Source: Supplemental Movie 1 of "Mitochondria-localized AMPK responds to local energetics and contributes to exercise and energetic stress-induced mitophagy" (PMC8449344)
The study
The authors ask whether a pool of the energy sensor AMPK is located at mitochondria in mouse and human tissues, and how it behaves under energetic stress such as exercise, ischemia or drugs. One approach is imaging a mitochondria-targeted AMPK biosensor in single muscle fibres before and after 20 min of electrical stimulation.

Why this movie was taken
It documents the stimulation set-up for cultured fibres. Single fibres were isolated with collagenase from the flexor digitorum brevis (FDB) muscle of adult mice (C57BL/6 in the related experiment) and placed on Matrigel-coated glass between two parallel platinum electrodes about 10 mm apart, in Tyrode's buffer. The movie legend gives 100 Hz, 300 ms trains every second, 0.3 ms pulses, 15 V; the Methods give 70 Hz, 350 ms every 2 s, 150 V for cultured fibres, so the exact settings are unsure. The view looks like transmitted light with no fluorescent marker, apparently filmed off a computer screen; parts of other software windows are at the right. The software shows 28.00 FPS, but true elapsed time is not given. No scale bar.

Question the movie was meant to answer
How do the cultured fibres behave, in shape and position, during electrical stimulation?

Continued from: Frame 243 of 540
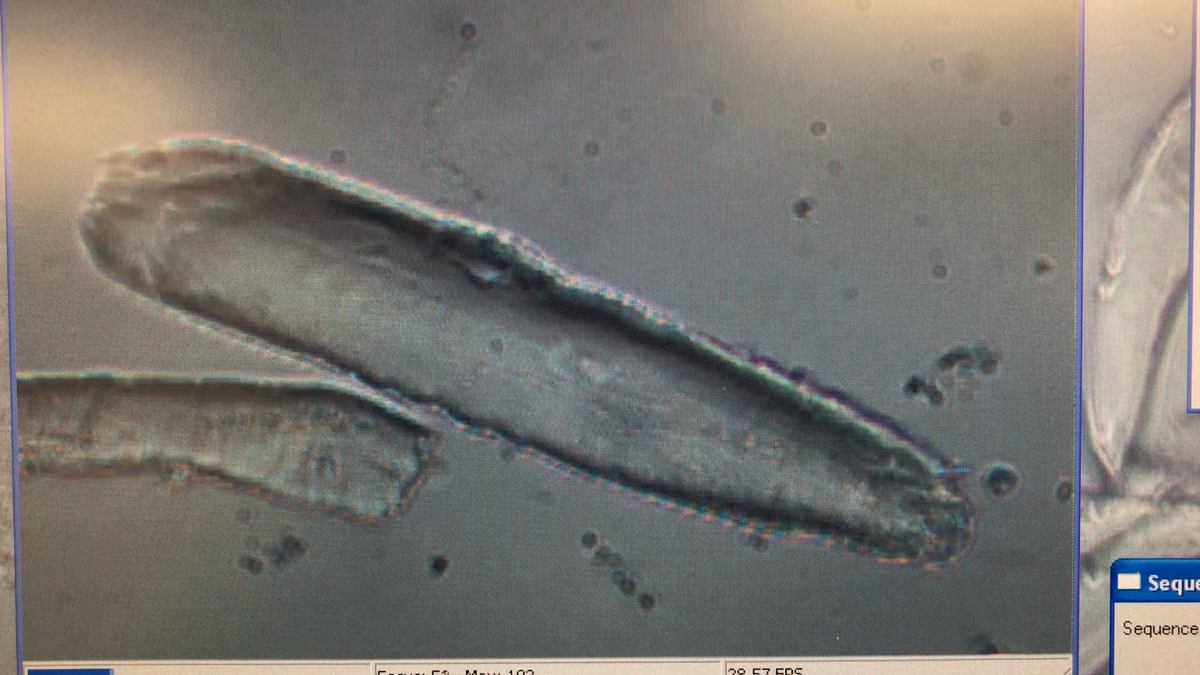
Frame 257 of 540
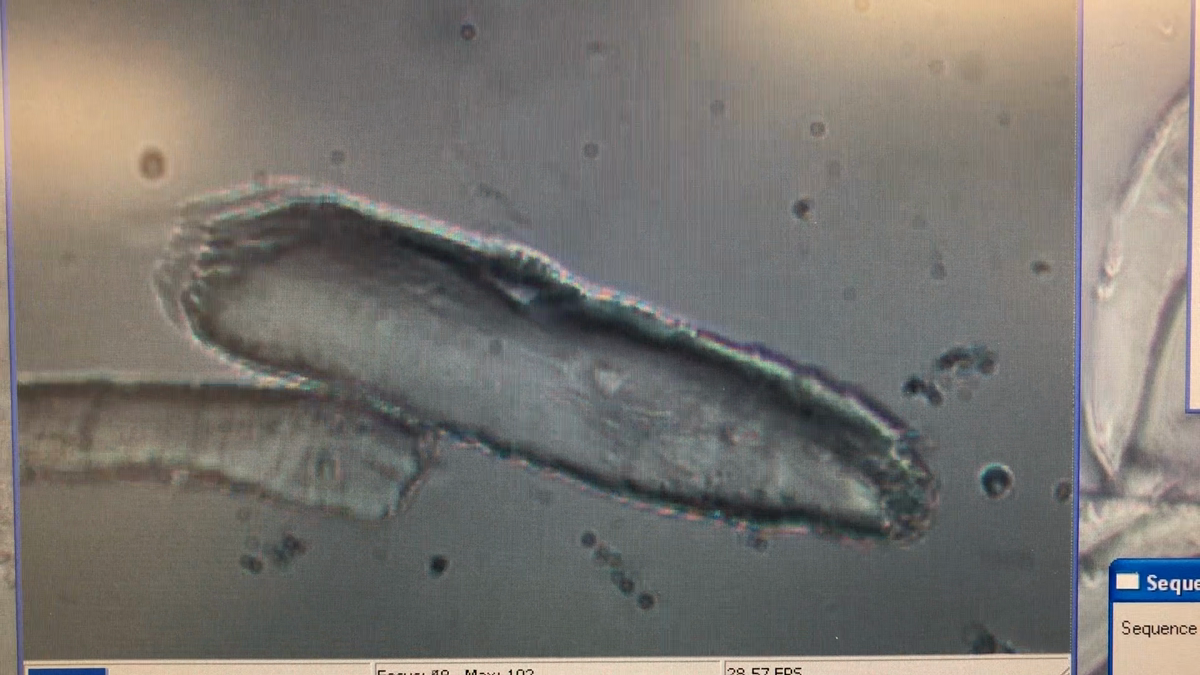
The main fibre completes its fifth contraction and begins to let go. Nearly three-quarters of the shortening is done by frame 245, with the ragged end nearer its final position than the fluted end, which still has about a third of its travel to make. The fibre goes on tightening slowly through frames 250–252 and reaches about a quarter below rest length, much as in earlier cycles. Calcium release and cross-bridge cycling therefore still give full, similar shortening, although this lightly loaded movement could hide a modest loss of force.

The fluted end is still sharp at frame 252 but doubles at 255, about 12 frames after onset, as in earlier trains. By frame 257 the fibre has regained roughly a third of its lost length. Release is thus not visibly delayed, so calcium reuptake and ATP-dependent detachment probably keep pace.

A bright spot near the fluted end appears only while the fibre is short and fades as it lengthens, probably because thickening shifts it into focus. The neighbour is nudged without shortening.

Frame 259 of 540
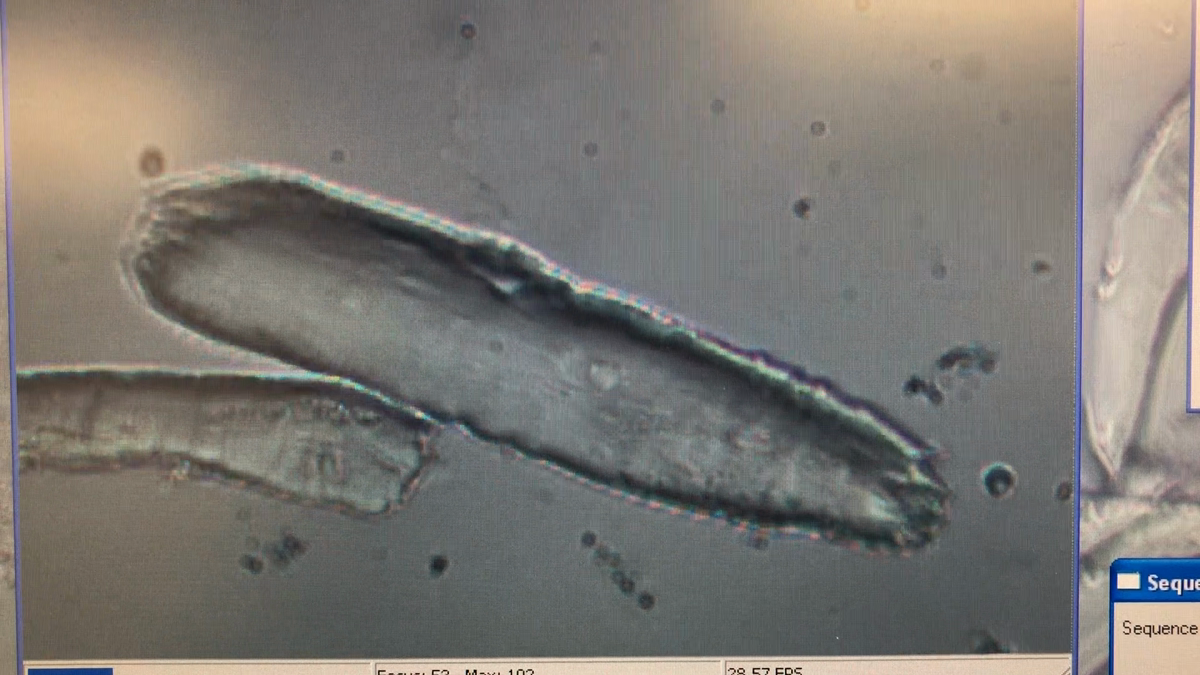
The main fibre is in the fast phase of its fifth relaxation, lengthening by about 6–8% in two frames, to about three-fifths of its lost length. Its time course resembles the fourth cycle, so SERCA uptake and cross-bridge detachment show no obvious slowing. This release comes a frame or two later than strict 60-frame pacing predicts, but the onsets near 60, 121, 182 and 243 fit a cycle of about 61 frames. The lag therefore probably reflects stimulus timing rather than fatigue.

The fluted end again travels two to three times as far as the ragged end and is approaching the particle, while the inclusion moves only slightly, as expected near the anchored region.

As the main fibre slims, it uncovers the neighbour's upper margin and a row of granules, so the two partly overlapped in depth rather than only pressing side by side. The neighbour's body shifts sideways more than its tip without lengthening, suggesting passive carriage or pull from out of view.

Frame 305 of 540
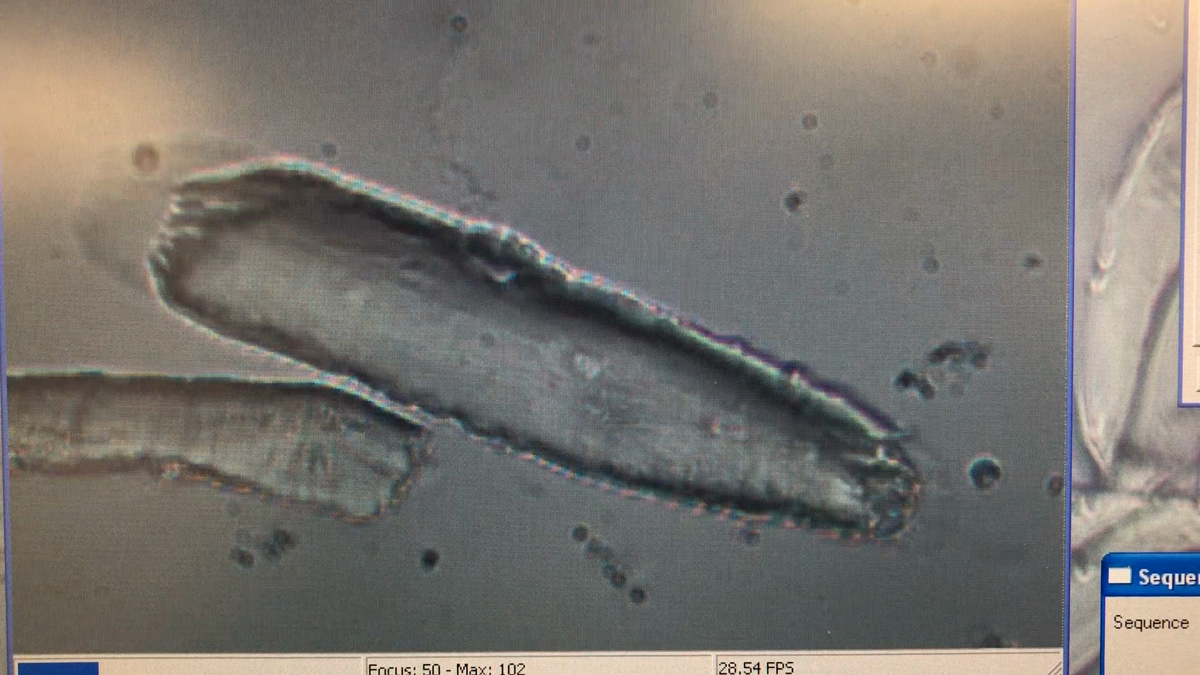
The main fibre finishes its fifth relaxation, rests, then fires a sixth contraction. By frame 267 it has regained about nine-tenths of its lost length. The fluted end then creeps slowly outward through frame 297, so calcium clearance and most of the elastic recoil probably finish well before the next train. The rest length is now just under 1% below that before the second contraction, while the immobile particles around it keep their spacing; a little shortening may be carried from one cycle to the next.

By frame 305 the fibre is about 15% shorter, its terminal folds are bunched and the particle is uncovered again. A faint trace of the relaxed outline remains, so most of this shortening happened within about a frame. The onset fits the 61-frame cycle, supporting electrode pacing. Activation is still abrupt, with no sign that excitation or calcium release is failing, though the contraction's full extent cannot yet be judged.

The fluted end has again moved about twice as far as the ragged end, so the Matrigel hold has probably not slipped abruptly. The neighbour's contact margin is still exposed and it does not shorten.

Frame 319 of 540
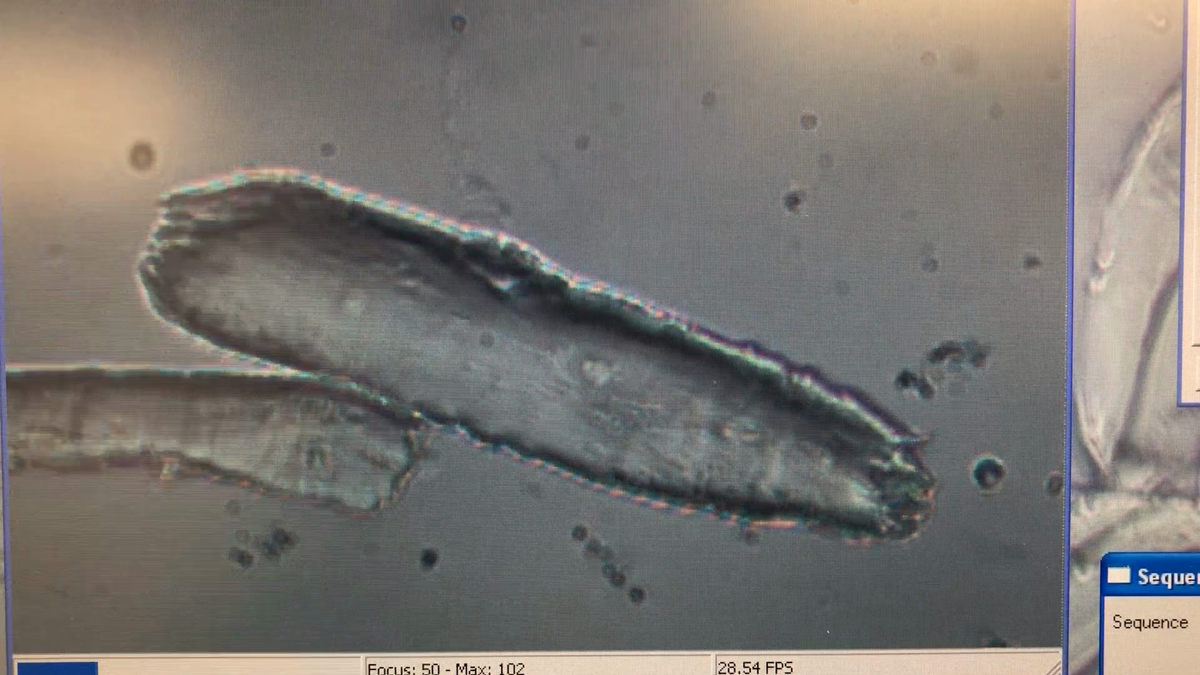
The main fibre completes its sixth contraction and has switched to fast relaxation. After the abrupt onset about four-fifths of the shortening is done within three frames; the fibre then tightens at a slow, nearly constant rate until about frame 314, where it is again roughly a quarter below rest length. It reaches no true plateau while the train lasts. Continued cross-bridge cycling against internal elasticity and Matrigel drag, with a fused tetanus keeping calcium high, would explain this.

By frame 317 the fluted end has begun to move outward, about 12 frames after onset as before. By frame 319 the fibre has lengthened by about a tenth more, regaining roughly half its lost length. SERCA uptake and cross-bridge detachment thus show no visible delay after six trains, so ATP probably still meets demand, although fibre length alone cannot report AMPK activity.

The fluted end again travels more than twice as far as the ragged end, so the off-centre hold persists. The neighbour shifts toward the slimming fibre without lengthening, again suggesting passive carriage.

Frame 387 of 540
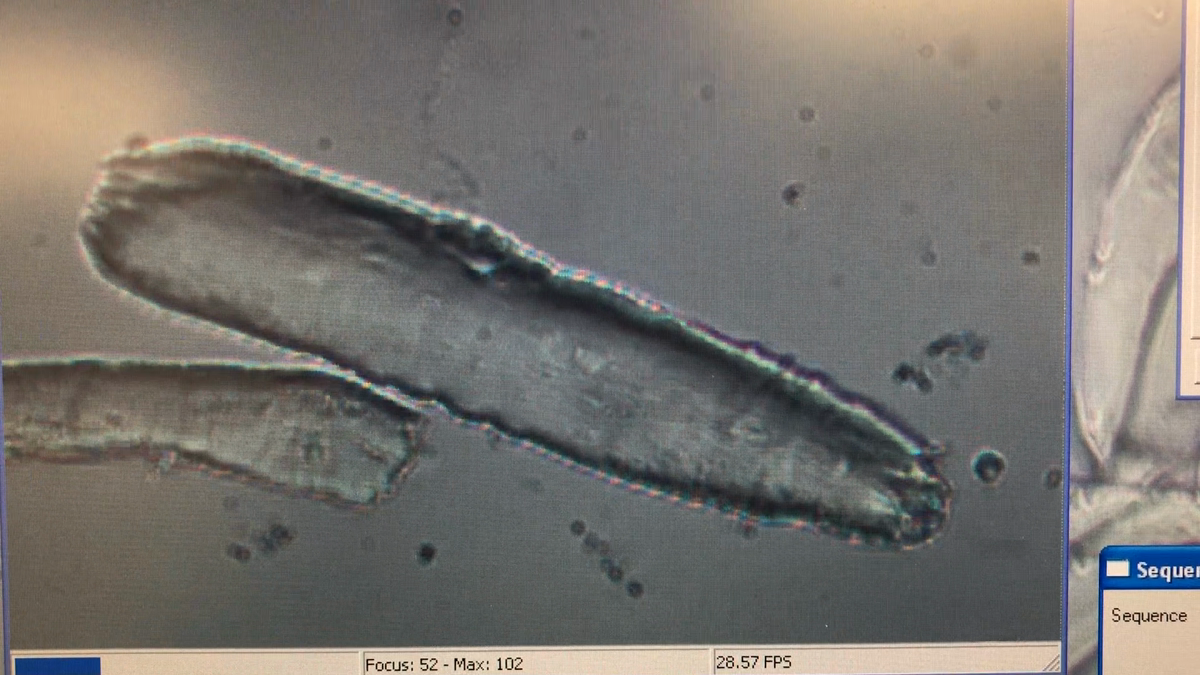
The main fibre completes its sixth relaxation, rests, and runs through a seventh contraction that is itself nearly undone by frame 387. By frame 330 it has regained about nine-tenths of its length, and it creeps only slightly further through frame 364, so calcium uptake and cross-bridge detachment still leave a long rest between trains. Its fluted end has nevertheless swung slightly toward the neighbour and rests about 1% short of the length before the second contraction, so the particle it once hid now shows at its edge. The seventh contraction begins at about frame 366, where the 61-frame cycle predicts it, and by frame 376 the fibre is again about a quarter shorter, with bunched terminal folds and the particle uncovered.

By frame 387 the fibre has recovered nearly nine-tenths of the lost length and its fluted end is just reaching the particle, as at this stage of earlier relaxations. Seven trains have therefore brought no visible loss of shortening or slowing of release; ATP supply probably still suffices, though an early metabolic strain or AMPK response would not show here.

The fluted end again travels more than twice as far as the ragged end, so the Matrigel hold persists. The neighbour still does not shorten.

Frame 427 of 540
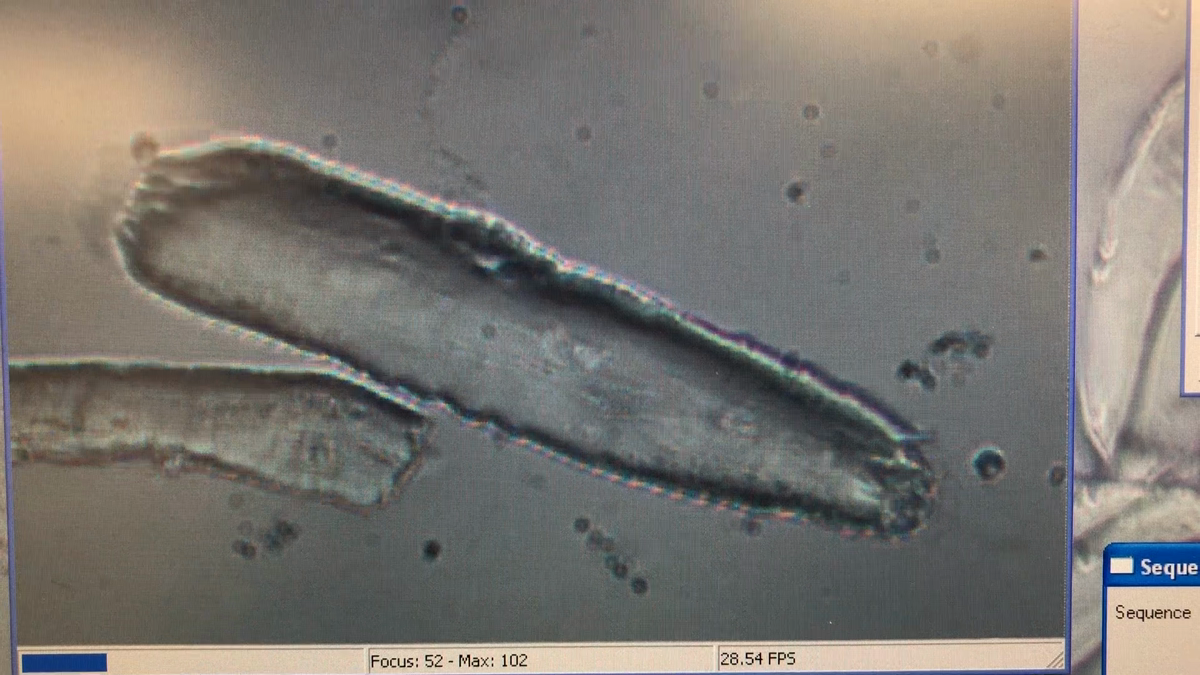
The main fibre completes its seventh relaxation, rests, and is caught early in an eighth contraction. It is nearly back to rest length by about frame 394, with slow creep afterwards, and stays extended through frame 420. Calcium uptake and cross-bridge detachment therefore still return the sarcomeres almost to rest. The return is not quite complete: this rest is about 1.4% shorter than the one before the second contraction, and part of the particle stays exposed. Passive recoil that the next train cuts short, a trace of resting tension, or Matrigel contacts re-forming at a shorter length could each explain it.

By frame 427 the fibre is just under a tenth shorter, roughly a third of its usual shortening, and the particle is coming clear of the fluted end. A faint trace of the relaxed end remains beyond the new edge, so shortening is again fast. The onset fits the 61-frame cycle, supporting prompt excitation and calcium release; the final extent cannot yet be judged.

The fluted end has so far moved only somewhat farther than the ragged end. This probably reflects the ragged end finishing its short travel first, as before, rather than Matrigel anchorage shifting. The neighbour does not shorten.

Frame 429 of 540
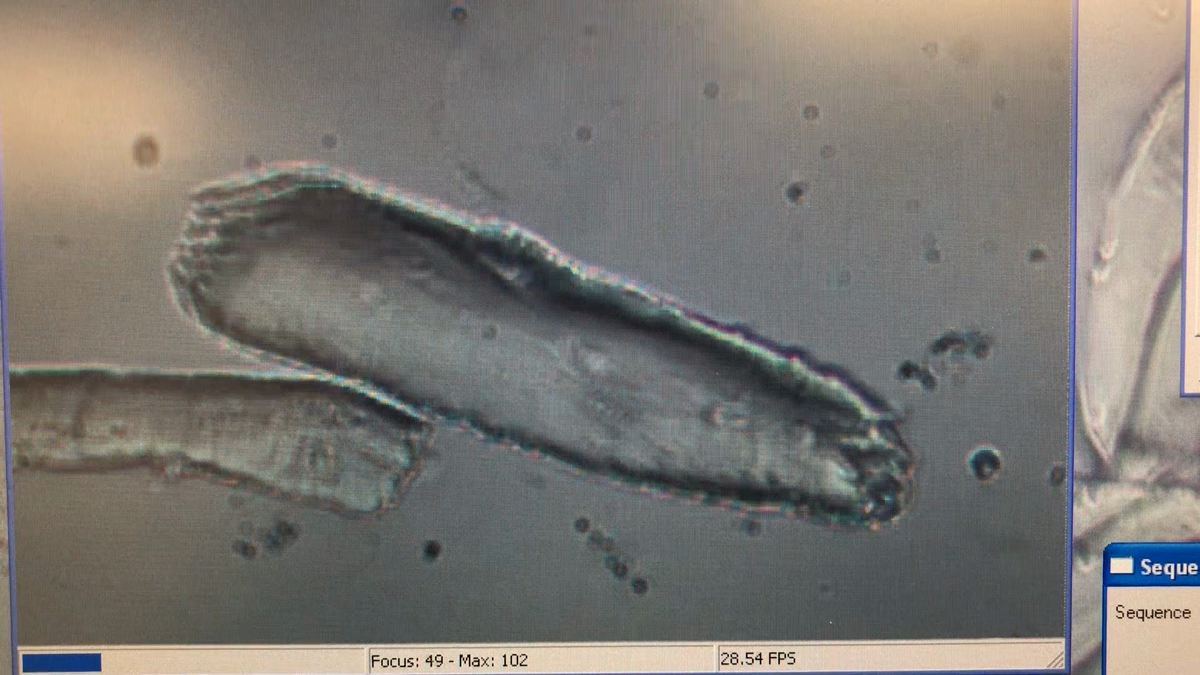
The main fibre drives its eighth contraction forward, shortening by about another tenth and thickening, which leaves it just under a fifth below rest length. Frame 428 superimposes the fluted end's earlier and later positions, so it moved quickly. A doubled margin there in frame 429 suggests that it is still travelling. Calcium release has therefore probably already recruited cross-bridges strongly, with more shortening likely before Matrigel drag and internal elasticity balance them. After seven trains, excitation still triggers an abrupt response, though the full extent of this one cannot yet be judged.

The fluted end now travels more than twice as far as the ragged end, its folds bunching and the particle left fully clear. This supports my reading that the more even travel at onset did not mean a shift in anchorage. The thickening fibre narrows the wedge and the neighbour's body and tip move aside together without clear shortening, again probably pushed passively.

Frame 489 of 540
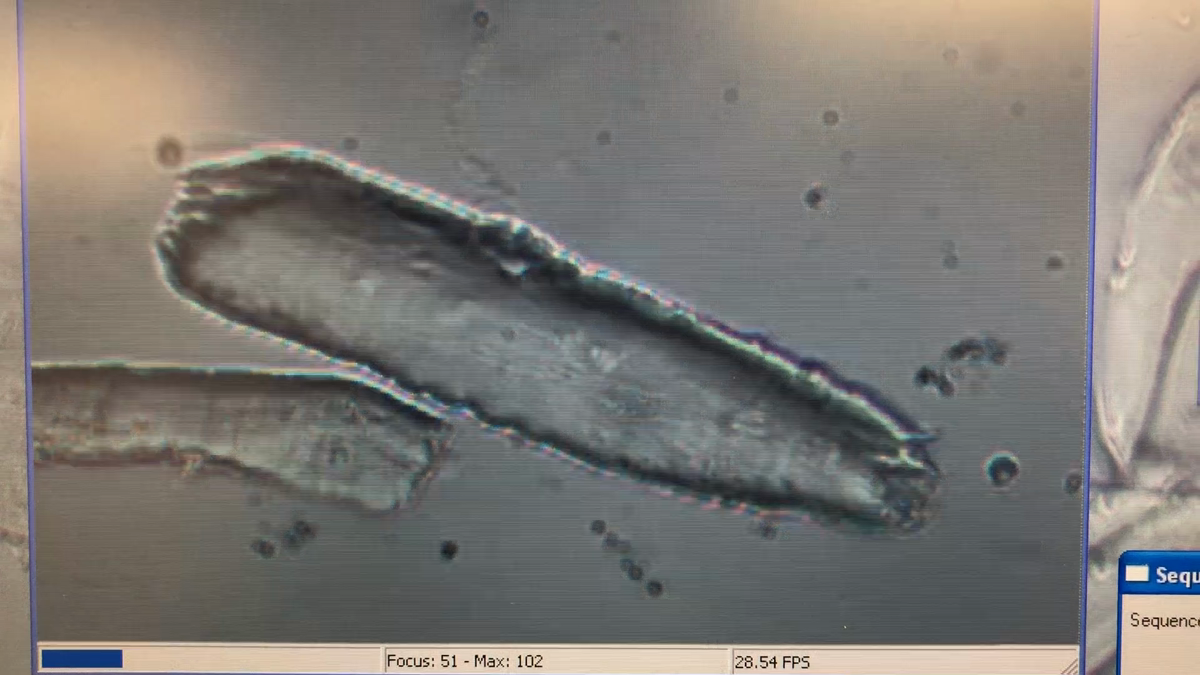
The main fibre completes its eighth contraction, relaxes, rests, and is caught early in a ninth. It reaches its shortest near frame 438, about a quarter below rest length, and is just starting to let go at frame 439, its terminal folds still bunched and its thickened body overlapping the neighbour's margin. By frame 449 it has regained nearly nine-tenths of its lost length, then creeps on through frame 479. The shortening left open last time thus reached the usual extent, and the speed of release gives no hint that calcium uptake or cross-bridge detachment is slowing; ATP probably still covers both. The resting fibre, however, is now nearly 2% shorter than before the second contraction and leaves part of the particle uncovered, continuing the small cumulative loss of rest length.

By frame 489 the fibre is about an eighth shorter, roughly half its usual shortening, and a faint trace of the relaxed end remains near the uncovered particle. The onset again fits the 61-frame cycle. The ragged end has covered about two-thirds of its short travel, the fluted end less than half of its longer one, the same sequence as before. The neighbour again does not shorten.

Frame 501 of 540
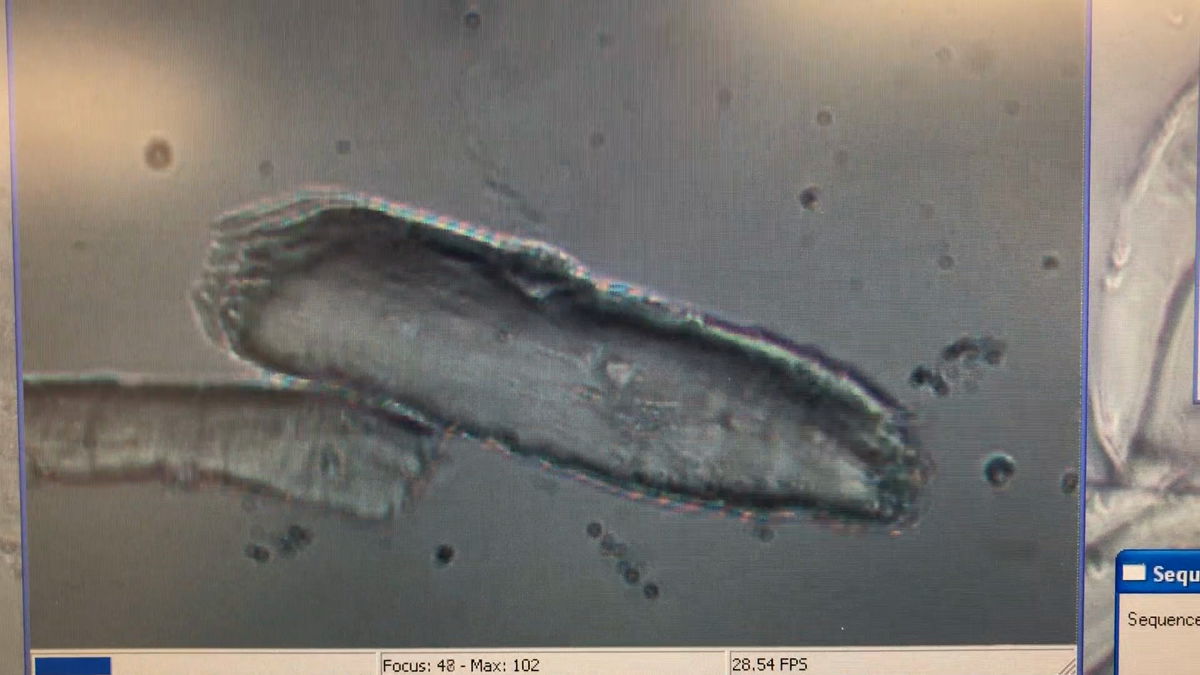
The main fibre completes its ninth contraction and begins to let go. About three-fifths of the shortening remaining after frame 489 is done by frame 491. The fibre then goes on tightening slowly and steadily until frame 499, by about another 5% of rest length, and ends a quarter below rest length, as in earlier cycles. The abrupt rise followed by slow shortening again fits a fused tetanus, with calcium probably kept high by repeated release while cross-bridges keep spending ATP against internal elasticity and Matrigel drag.

In frame 501 the fluted end shows two outlines about 2–3% of fibre length apart, a blend of shorter and longer positions, so release is already fast. It begins at about frame 500, 11–12 frames after onset, as before. The bright spot near that end, sharp while the fibre is short, fades again, consistent with a focus change.

Nine trains have brought no visible loss of shortening or delay in release, so calcium handling and ATP supply probably still suffice. The neighbour is pushed aside without shortening.

